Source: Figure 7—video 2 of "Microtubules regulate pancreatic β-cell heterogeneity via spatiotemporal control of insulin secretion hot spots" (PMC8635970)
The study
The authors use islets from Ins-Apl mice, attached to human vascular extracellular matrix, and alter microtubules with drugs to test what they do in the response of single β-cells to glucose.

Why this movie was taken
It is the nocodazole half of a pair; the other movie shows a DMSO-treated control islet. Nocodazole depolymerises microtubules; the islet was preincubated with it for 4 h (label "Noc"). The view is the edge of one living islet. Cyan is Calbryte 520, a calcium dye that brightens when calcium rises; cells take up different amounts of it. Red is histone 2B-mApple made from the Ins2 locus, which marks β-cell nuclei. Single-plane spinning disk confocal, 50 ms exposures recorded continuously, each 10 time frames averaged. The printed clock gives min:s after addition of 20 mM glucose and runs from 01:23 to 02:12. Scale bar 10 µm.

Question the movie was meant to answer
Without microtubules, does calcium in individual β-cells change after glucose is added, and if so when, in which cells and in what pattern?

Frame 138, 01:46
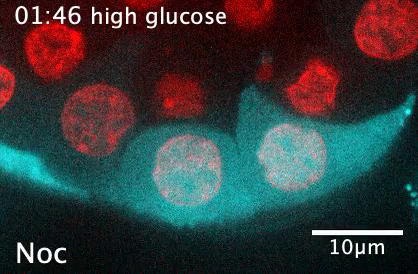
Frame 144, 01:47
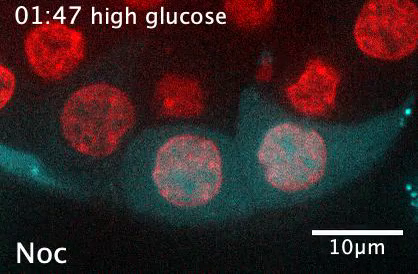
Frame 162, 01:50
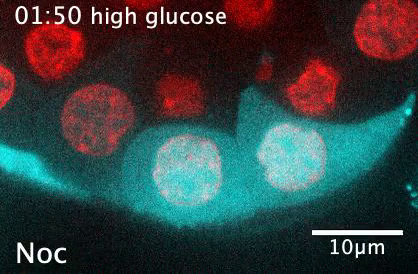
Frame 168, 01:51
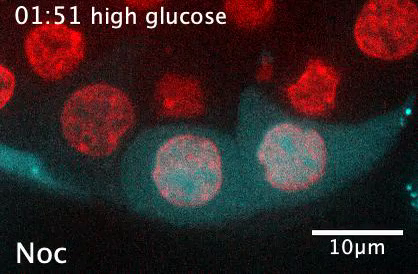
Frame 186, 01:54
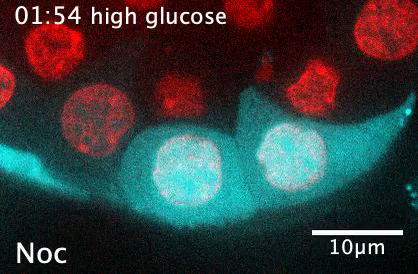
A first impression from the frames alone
A calcium gradient toward the islet margin returns with each discharge despite nocodazole. Seen: at onset and peak (frames 138, 162, 225, 264, 288) the rounder cell is brighter on its outward side than on its inner side, and the excess largely disappears as the discharge falls (168, 189, 246). Inference: a gradient that comes and goes fits stronger entry or weaker buffering on one face better than fixed thickness or dye loading. If that face touches matrix, calcium-channel clusters there would not need intact microtubules to stay in place, separating channel positioning from microtubule-based granule control. Caveats: the nucleus may shield the inner cytoplasm, an overlapping thin process from the strip could lie under the outward band, and nothing shows that microtubules are gone.

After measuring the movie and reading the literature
One cell's outer rim leads each calcium pulse
In one insulin-secreting cell treated with a microtubule drug, the cytoplasm facing the islet's edge brightened earlier than the rest of the cell in all seven strong calcium pulses, but the cause is untested and only two of the four cells measured in the drug and control movies showed an outward lead.

The cause of this pattern could not be tested: the movie has one plane, no matrix marker and no tubulin stain. What can be tested is whether the outward side of the rounder rim cell leads, and it does.

The file holds 100 images, each repeated three times, about 0.5 s apart, with negligible drift. In 7 of 7 steep onsets the outward band was further along than the left, top and right cytoplasm, well beyond pixel noise. In 2 of 7 it was already falling while the left side still rose, which no monotone display curve can produce. The nucleus lagged.

The rest of the sighting is narrower than described. The excess does not vanish: a transient lead rides on a roughly 1.3-fold larger amplitude that lasts through the plateau. There is a step between zones, not a smooth gradient. The elongated cell's outer patch leads its inner patch in only 2 of 7 events.

In the DMSO movie the elongated cell's outer rim leads its body in 8 of 10 spikes, which favours an outward bias, but in the round cell the inner edges lead (8 and 9 of 10) and the outer ones do not (4 and 0 of 10). That makes 2 of 4 cells, one in each treatment. The lead is therefore neither peculiar to nocodazole nor reliably outward.

I first favoured light from overlapping neighbours, because simple mixtures fitted well. A stricter test weakened this. With all regions of the same cell and time shifts allowed, the elongated cell adds nothing and only the strip at left improves the fit; event-by-event agreement with neighbours was as strong in a control region. Overlap by the strip and a thin, fast-filling rim now stand about equal, at 35% each. Polarised calcium entry is about 25%. A lead from geometry would need no special channels, but the left cytoplasm at matched distance from the nucleus is slower, which geometry must explain by thickness that was not measured.

The source paper measures one region per cell and does not report this; Figure 7, its supplement and Figure 9 were opened. Calcium waves that begin at the capillary face are published in slices and are rare in isolated islets. What would be new is persistence of such a bias in nocodazole, and one cell cannot establish it. The deciding test is sparse labelling of single rim cells with fast z-stacks, a marked matrix face and tubulin staining, in DMSO and nocodazole.

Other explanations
1. Stronger calcium entry on the matrix-facing side, about 25%. For: 7 of 7 events in the rounder cell and 8 of 10 in the DMSO elongated cell, whose inner rim leads in 1 of 10; published waves start at the capillary face. Against: no outward lead in the nocodazole elongated cell (2 of 7) and the reverse in the DMSO round cell, so 2 of 4 cells; timing flat with depth; matrix contact of this edge is not shown, and the ECM-attached face in this preparation is the coverslip side.
2. Display scaling, clipping or drift, about 5%. Brightness, contrast and gamma were adjusted, so the lasting 1.3-fold excess is not safe. Against: the rank reversal in 2 of 7 events survives any monotone curve; drift is negligible.
3. Fixed thickness or dye loading of one cell alone: rejected for the transient lead, which it cannot produce, but possible for the lasting excess.
4. Nuclear blur slowing the inner side: contributes next to the nucleus but is not sufficient, since the left side stays slow farther out.

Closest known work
Nearest: PMC9126582 (opened), eLife 2022. In mouse slices glucose-evoked calcium waves start at the capillary face and cross the cell at about 51 um/s; in isolated islets they are rare and slow (1.8 um/s). Same: calcium first at one face with each spike. Different: capillary marked, GCaMP6, no nocodazole in the passages read. Left as new: an outward lead in one cell of a nocodazole-treated islet.
Ohara-Imaizumi 2019 Cell Reports (not opened; as cited): ELKS and a calcium-channel beta subunit regulate polarised influx.
PMC10250740 (opened, passages): review linking integrin/FAK to site-specific calcium entry and microtubules to restricted secretion.
PMC8918791 (opened, passages): cortical complexes and possible channel activation; no nocodazole result in the passages returned.
PMC11817236 (opened, passages): larger submembrane calcium oscillations in isolated beta cells; not tied to a matrix side.
PMC10632159 (opened, passages): same laboratory's islet preparation; flattening mainly at the attached surface.
PMC4079948, PMC7864831, PMC12803835: search abstracts only; polarity of secretion or scaffolds towards capillaries.

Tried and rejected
Overlap by the elongated cell: favoured by simple fits, not supported once all own-cell regions and time shifts were allowed; only the strip still helped. Event-by-event tracking of neighbours: positive, but equally so in the control region. Phase correlation gave exactly zero shift, probably locked on fixed pattern; replaced by nuclear centroids. The first 'inner' ROI lay inside the nucleus and was redrawn. Halo fits did not favour neighbours. DMSO ratios vary widely because spikes are short relative to sampling, so spikes were counted and shifts computed.

